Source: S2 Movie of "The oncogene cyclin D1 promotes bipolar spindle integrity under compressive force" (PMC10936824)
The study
The authors compare human MCF10A breast epithelial cells that stably overexpress the oncogene cyclin D1 with control MCF10A cells, looking at mitotic spindle architecture and at how metaphase spindles respond when the cell is squeezed.

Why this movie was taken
It is the cyclin D1-overexpressing example from the compression experiments; a separate movie shows a control cell. A PDMS microfluidic confiner lowers a pillared coverslip onto the cell over 4 min, to a nominal height of 5 µm, then holds it for about 70 min. The proteasome inhibitor MG132 was added beforehand to prevent anaphase entry. Two panels of the same cell: left, transmitted light (apparently phase contrast; the caption does not say); right, spinning disk confocal image of microtubules labelled with SiR-tubulin, shown in grey. Clock in min:sec, from -03:35 to 76:06, with zero presumably compression onset; early frames are labelled "before compression". Scale bars 5 µm. Playback 30 frames per second.

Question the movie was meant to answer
What happens to the shape and organisation of the metaphase spindle, including its poles, in a cyclin D1-overexpressing cell during sustained compression?

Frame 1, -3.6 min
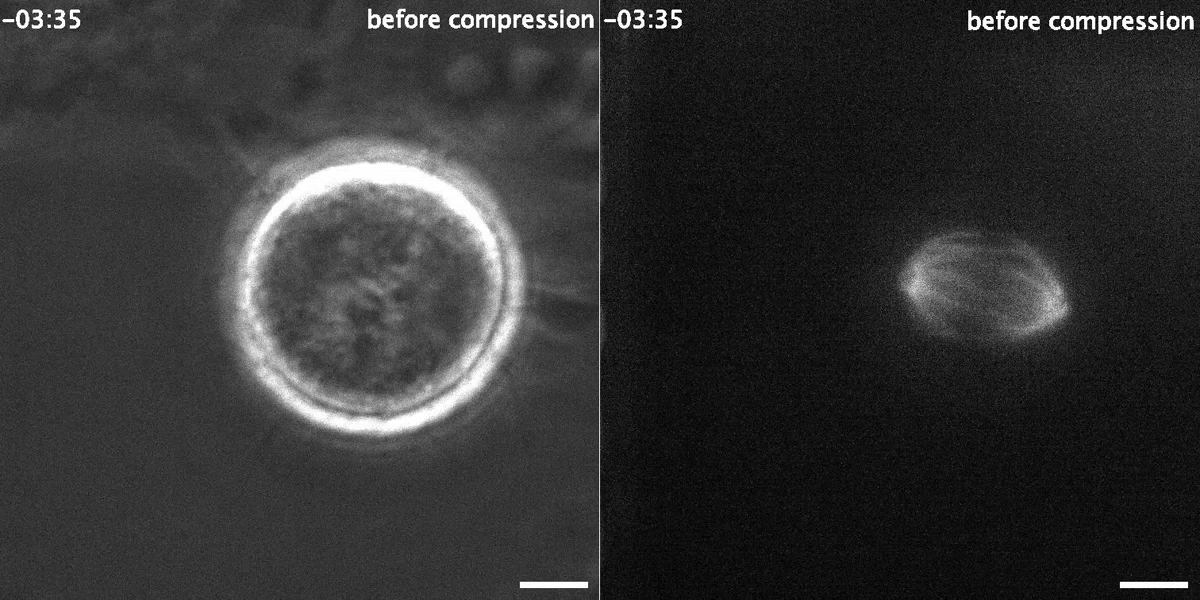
This MCF10A cell is held in metaphase, its bipolar spindle assembled and waiting. Known from other work: a mitotic cell rounds up as osmotic pressure swells it against a contractile actomyosin cortex, giving the spindle room. Inside, kinetochore fibres tie chromosomes to the poles, antiparallel bridging microtubules and kinesin-5 push the poles apart, and dynein and NuMA gather minus ends, with pericentriolar material holding each pole together. MG132 blocks the proteasome, so cyclin B and securin persist and anaphase cannot start; any later change should therefore not be normal mitotic exit, though a long arrest can itself weaken poles and chromatid cohesion.

Here the cell is nearly spherical, about 18–20 µm across, with a smooth, refractile edge. SiR-tubulin shows fibres bowing outward from two focused poles, forming a spindle roughly 12 µm long and 8 µm wide, with both poles near the same focal plane. The fainter interior at mid-spindle probably includes the space occupied by chromosomes, which are unlabelled.

Flattening this cell to a nominal 5 µm, below the spindle's present width, will force the spindle to deform. The test is whether its microtubules adapt and its two poles stay intact under cyclin D1 overexpression.

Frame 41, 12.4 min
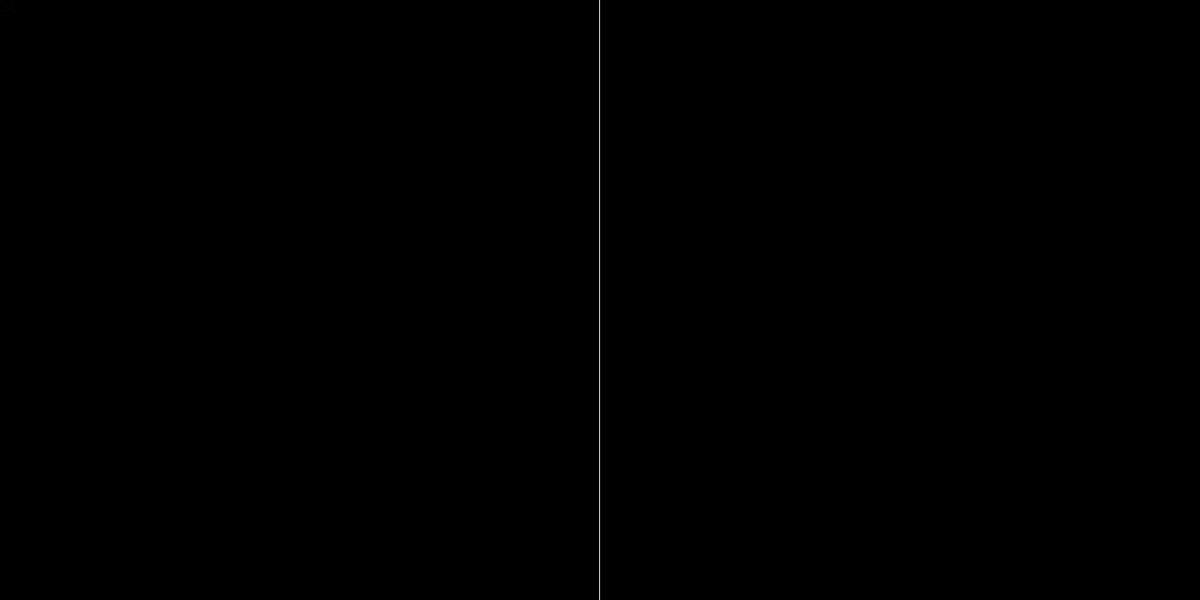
The cell shows no biological change over this interval. The movie holds the same metaphase image, with its own clock stuck at -03:35 "before compression", so the round cell and the two focused spindle poles are one repeated time point and say nothing about how stable the spindle is over minutes.

The blank frame is a break in the recording or editing: transmitted light and SiR-tubulin vanish together, so it cannot be read as microtubule depolymerisation or cell loss. It carries no clock, so the 12.4 min label does not establish how long the cell has been under load.

If the confiner comes down during this gap, the first elastic and viscous response of the spindle will go unseen. The next visible spindle will then show the combined result of flattening and any early remodelling, to be judged against the intact bipolar spindle at -03:35.

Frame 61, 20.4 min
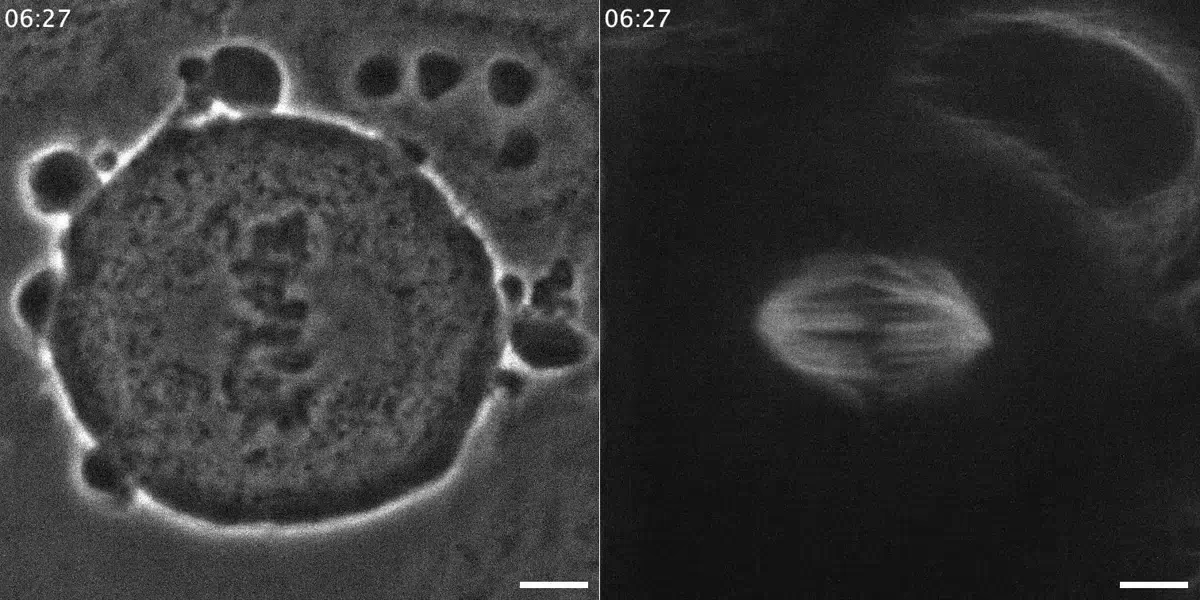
The confiner has flattened the cell, and the spindle has spread with it while staying bipolar. The movie's clock reads 06:27, about 2.5 min after the 4-min descent if zero is its onset. The cell is now about 30–32 µm across; a 19 µm sphere pressed into a 5 µm disc would reach about this diameter, so the cell has probably kept most of its volume. Rounded blebs ring its edge, probably where raised pressure pushes membrane off the actomyosin cortex.

SiR-tubulin shows a spindle about 17 µm long and 11 µm wide, larger in both directions but with nearly its original proportions. Flattening could widen it passively, while microtubule growth and sliding may add length; the gap hides their order. Chromosomes, now visible as a phase-dense plate across mid-spindle, remain aligned, with no sign of anaphase. One pole is sharply focused and the other blunter, which may reflect tilt or early broadening; neither has visibly split.

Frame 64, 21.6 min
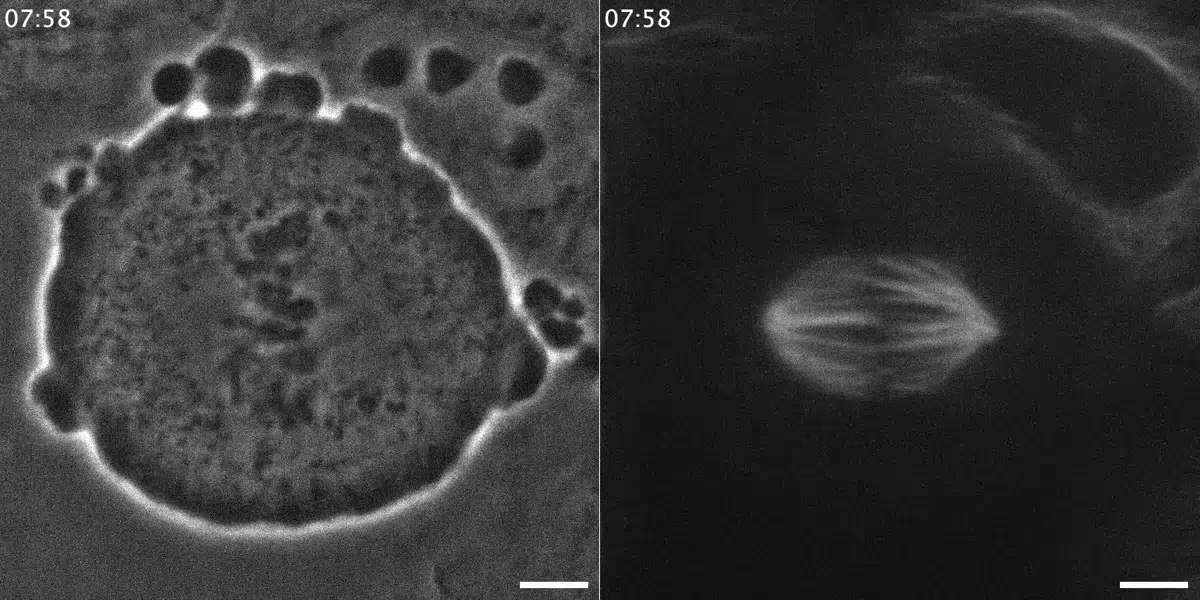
The cortex is yielding locally and repairing itself, while the spindle holds steady under load. Over these 90 s, the blebs beside the spindle pole farther from the neighbouring interphase cell shrink into smaller lobes and largely retract, as new ones swell along other stretches of the edge within about 30 s. Known from other blebbing cells: pressure drives membrane off the cortex, then actin, ERM proteins and myosin II rebuild beneath it and pull it back. The retractions here fit that cycle, and argue against simple membrane rupture. Leaving the blebs out, the cell's footprint still grows by about 7%, so the cell is probably still flattening, through confiner settling or slow cortical creep, or taking up water.

SiR-tubulin shows the spindle still about 17 µm long and 10–11 µm wide, with distinct fibre bundles running to both poles, so most of its spreading was probably over by 06:27. One pole stays sharp and the other blunt throughout, although tilt could produce this difference. The chromosome plate looks less crisp but stays at mid-spindle, with no segregation.

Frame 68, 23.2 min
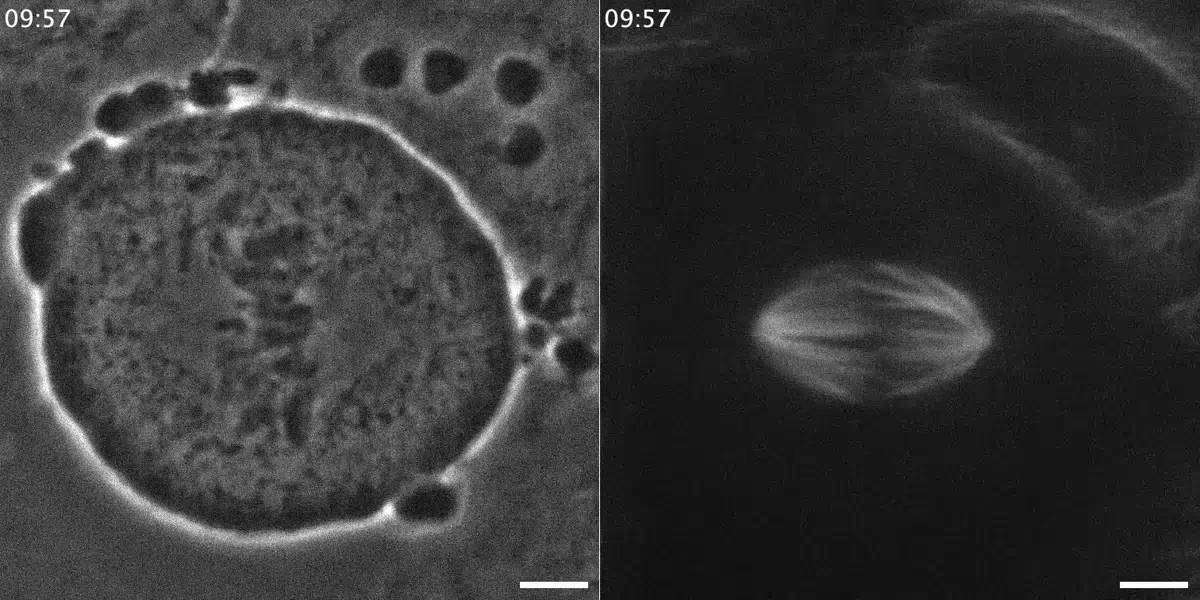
The spindle holds its bipolar form under sustained load, and the pole that looked blunt now looks better gathered. SiR-tubulin shows its fibre ends converging from a rounded cap to a clear point over about 2 min, with length (about 17.5 µm) and width (about 10 µm) barely changed. Dynein and NuMA may be drawing minus ends back together, but a small tilt of the spindle into the focal plane would look the same. Either way, the difference between the poles was not fixed, and this pole shows no sign of fragmenting so far.

The chromosomes remain at mid-spindle as a stack of short, dense bars, with no separation toward the poles, consistent with the MG132 block.

The cortex keeps cycling while the footprint creeps up by a further 3%. Several blebs shrink into small lobes, while a broad one, some 8 µm along the edge, lifts off within 30 s and is already flattening in the next 30 s, when another bulges on the opposite flank. Pressure therefore probably remains high, with cortical repair keeping pace.

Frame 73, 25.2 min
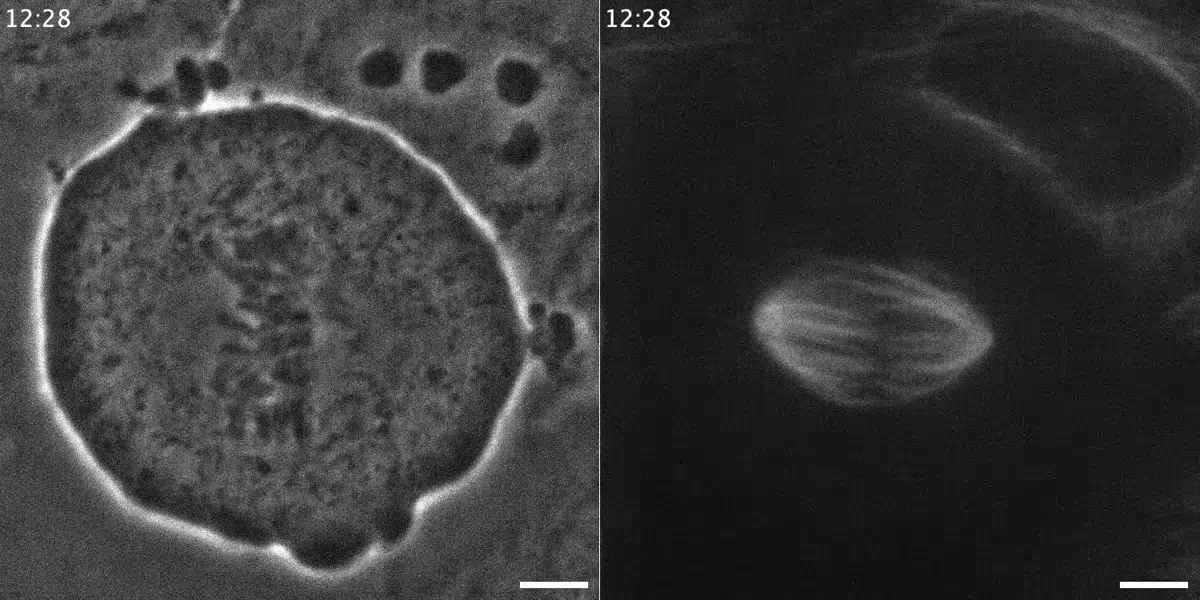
The pole farther from the neighbouring interphase cell has lost its point again, so its focusing about 2.5 min ago was transient and not a lasting repair. SiR-tubulin shows this pole still pointed at 10:28, then a rounded cap from about 10:59 onward, while the opposite pole stays sharp and length holds near 17.5 µm. Minus-end gathering by dynein and NuMA may be weakening at one pole, but slow rocking of the spindle through the focal plane would also blunt it reversibly. No separate extra pole is visible.

Chromosomes stay across mid-spindle without segregating.

At the cortex, blebs on one flank now creep sideways as well as retract: one shifts along the edge and flattens by 11:28, and a second, swelling by 10:59, advances the same way. Known from other blebbing cells: membrane detaches at a bleb's leading side while cortex rebuilds behind. Most blebs elsewhere have shrunk, which suggests stronger membrane–cortex attachment or easing pressure.

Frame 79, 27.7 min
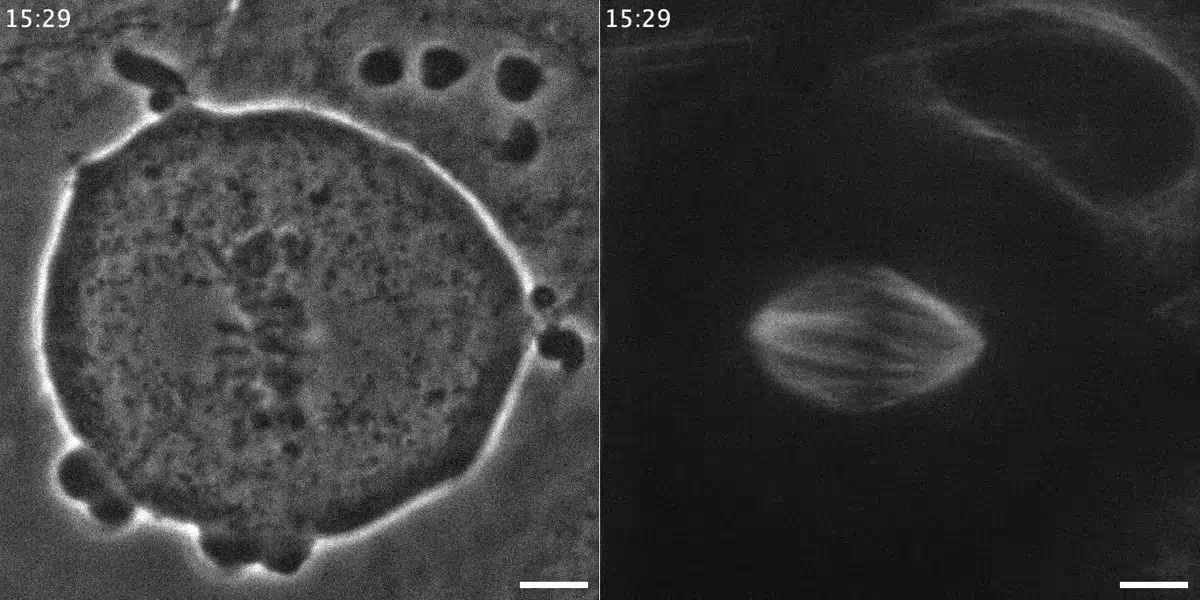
The pole farther from the neighbouring cell narrows again, so its blunting is reversible so far. SiR-tubulin shows a rounded cap there until about 13:28, then a tapered end with a stronger fibre bundle from 14:28 to 15:29. Renewed minus-end gathering by dynein and NuMA could do this, as could rocking through the focal plane; steady loss of focusing now looks less likely. The opposite pole stays pointed, and length (about 17.5 µm) and width (about 10.5 µm) hold, so microtubule turnover and sliding are probably near balance in the flattened shape.

Chromosomes remain as bars across mid-spindle. At one end of the plate several form a ring-like cluster by 13:59, probably local reorientation, with no movement toward the poles.

Pressure has probably not eased as the last note suggested: one bleb retracts by 12:58 as a broad one lifts on the flank facing the neighbour. That flank smooths by 14:58, while new blebs erupt elsewhere within 30 s.

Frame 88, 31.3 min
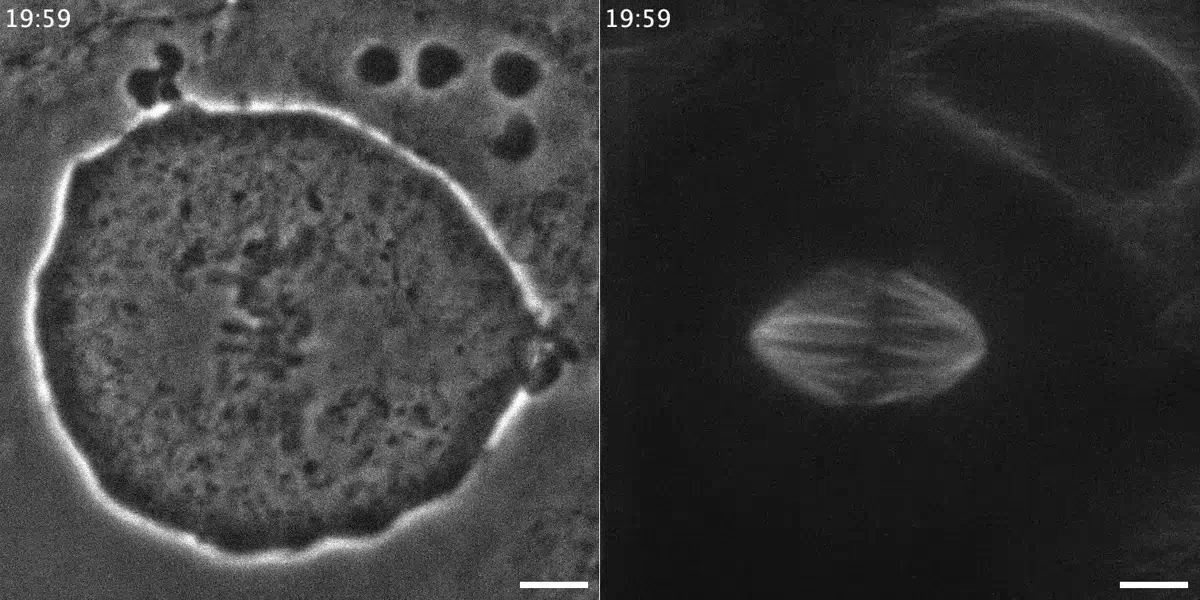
The spindle stays bipolar and constant in size, but focus passes from one pole to the other. SiR-tubulin shows the pole farther from the neighbouring cell tapered in every frame, its longest focused spell so far, while the opposite pole, pointed until about 16:29, broadens from 16:59 as fibres along one flank bulge outward and only its tip stays narrow. Uneven minus-end gathering could do this, as could a slight tilt. Length (about 17.5 µm) and width (about 10 µm) hold. By 19:59, bundles in each half-spindle converge toward a dim central band at the chromosome plate. These are probably kinetochore fibres ending on chromosomes, seen better after a small focal shift.

The ring-like chromosome cluster persists to about 18:30, then loosens into irregular bars, probably by local reorientation, with no segregation.

Blebs present at 15:29 retract by 16:29, and successive ones along the lower flank flatten within a minute or so. By 19:59 most of the edge is only gently scalloped, so cortical repair may be outpacing detachment, though earlier lulls reversed. The cell body now spans roughly 33–37 µm. Its footprint, about 16% larger than at 06:27, has almost levelled off since 12:28, so most of that extra spreading came early.

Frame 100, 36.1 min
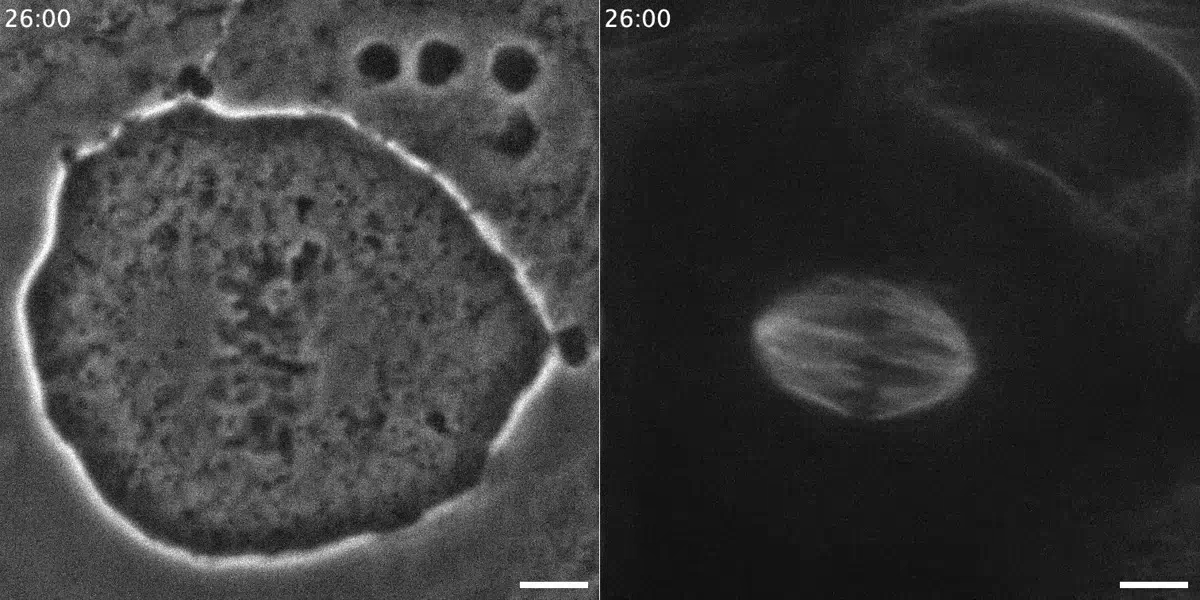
Both spindle poles are now losing their tight focus. SiR-tubulin shows the pole nearer the interphase neighbour, already broadening, ending along a wide face by 22:59, and the other pole rounding from 24:00. The spindle also rotates roughly 8° in plane, and its length falls slightly, from about 17.5 to 17 µm, at nearly unchanged width. Weaker minus-end gathering by dynein and NuMA, or loosening pericentriolar material, could spread the fibre ends; a tilt out of focus could explain both the blunting and shortening. No separate extra pole is visible, and the earlier blunting reversed, so splitting cannot be called.

Chromosomes remain across mid-spindle, shifting locally without segregating. Rotation could reflect changed astral pulling or cytoplasmic flow.

Blebs now appear singly at three sites between 20:30 and 22:59, each shrinking or gone within about a minute; no large ones are seen afterward, so membrane–cortex attachment is probably mostly holding. The footprint still creeps up by about 4%.

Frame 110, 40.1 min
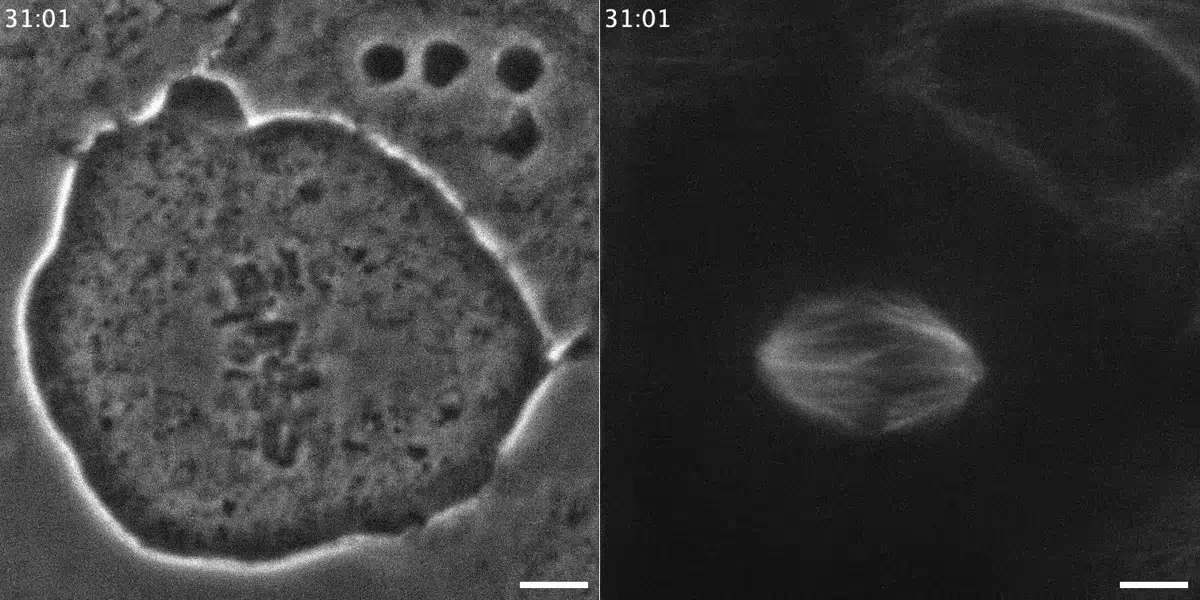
The loss of pole focus reverses, so the pole nearer the interphase neighbour has not broken down. SiR-tubulin shows its fibres still ending on a blunt face at 27:00, then converging to a point from about 28:30 to 31:01. The opposite pole stays broader but tapered. Length (about 17 µm) and width (10–10.5 µm) hold as the spindle turns back some 4°. Minus-end gathering by dynein and NuMA could restore the point, but rocking through focus would also fit, and the chromosome bars grow crisper over the same minutes. Those bars stay at mid-spindle, with no segregation and no extra pole.

The cortex is blebbing strongly again, so the lull did not last. One bleb at 27:00 shrinks by 27:30 as another erupts across the cell; that one nearly flattens by 28:30, re-inflates by 29:31, and is gone by 31:01, with a fresh bleb beside it. Another rises and flattens near the neighbour-facing corner around 28:00–29:00. Repeated failure at the first site suggests a patch of weak membrane–cortex attachment under persistent pressure.

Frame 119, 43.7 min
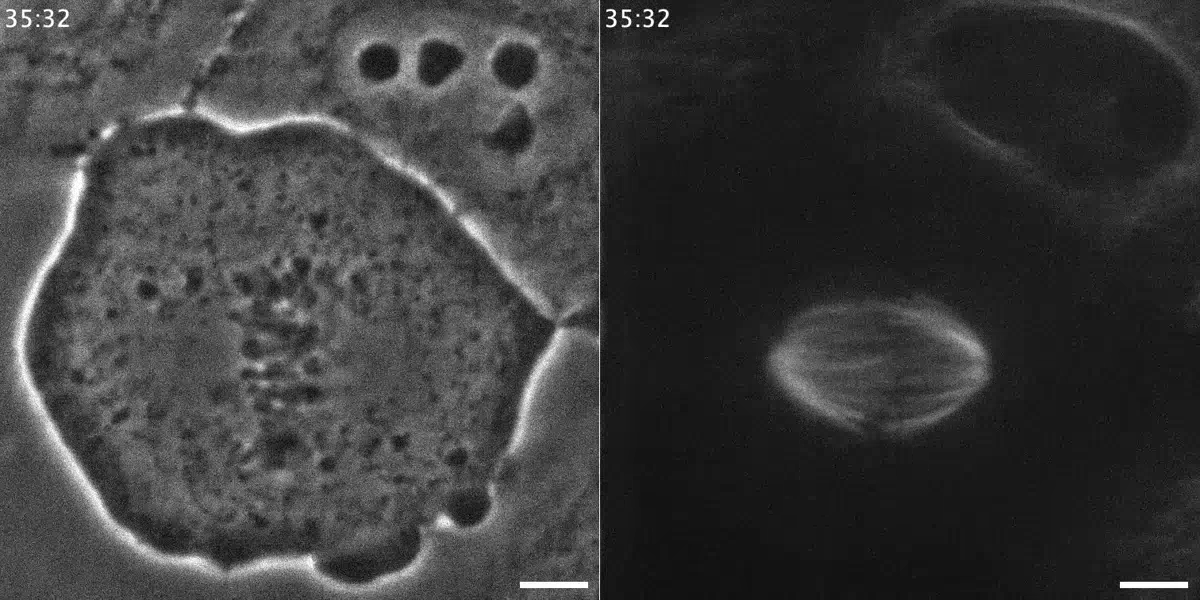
The spindle stays bipolar and compact while the cortex fails at one site after another. SiR-tubulin shows length holding near 17 µm and width near 10 µm. The pole nearer the interphase neighbour rounds at 31:31–33:31, tapers to a small tip by 34:31, and is blunt again at 35:32, so each regathering is brief. No extra pole is visible. Bundles along the spindle's edge brighten as its interior dims, a gradual change already under way earlier; fibres may be collecting at the periphery, or the inner ones may be leaving focus.

At one end of the chromosome plate, bars give way to rounder bodies from about 33:31, and dark granules line up beyond the plate, two lying outside the spindle by 35:32. These are probably vesicles or other organelles collecting along the spindle's edge, but chromosomes escaping, for example through cohesion fatigue under MG132 (known in other cells, PMC3149067), cannot be excluded without a DNA label. Most bars remain at mid-spindle.

The bleb present at 31:01 retracts within 30 s. Others follow on the neighbour-facing flank, then narrow-necked ones on the free edge, then along the lower flank. The weak patch I suggested earlier stays smooth from 31:31, so attachment probably fails more randomly.

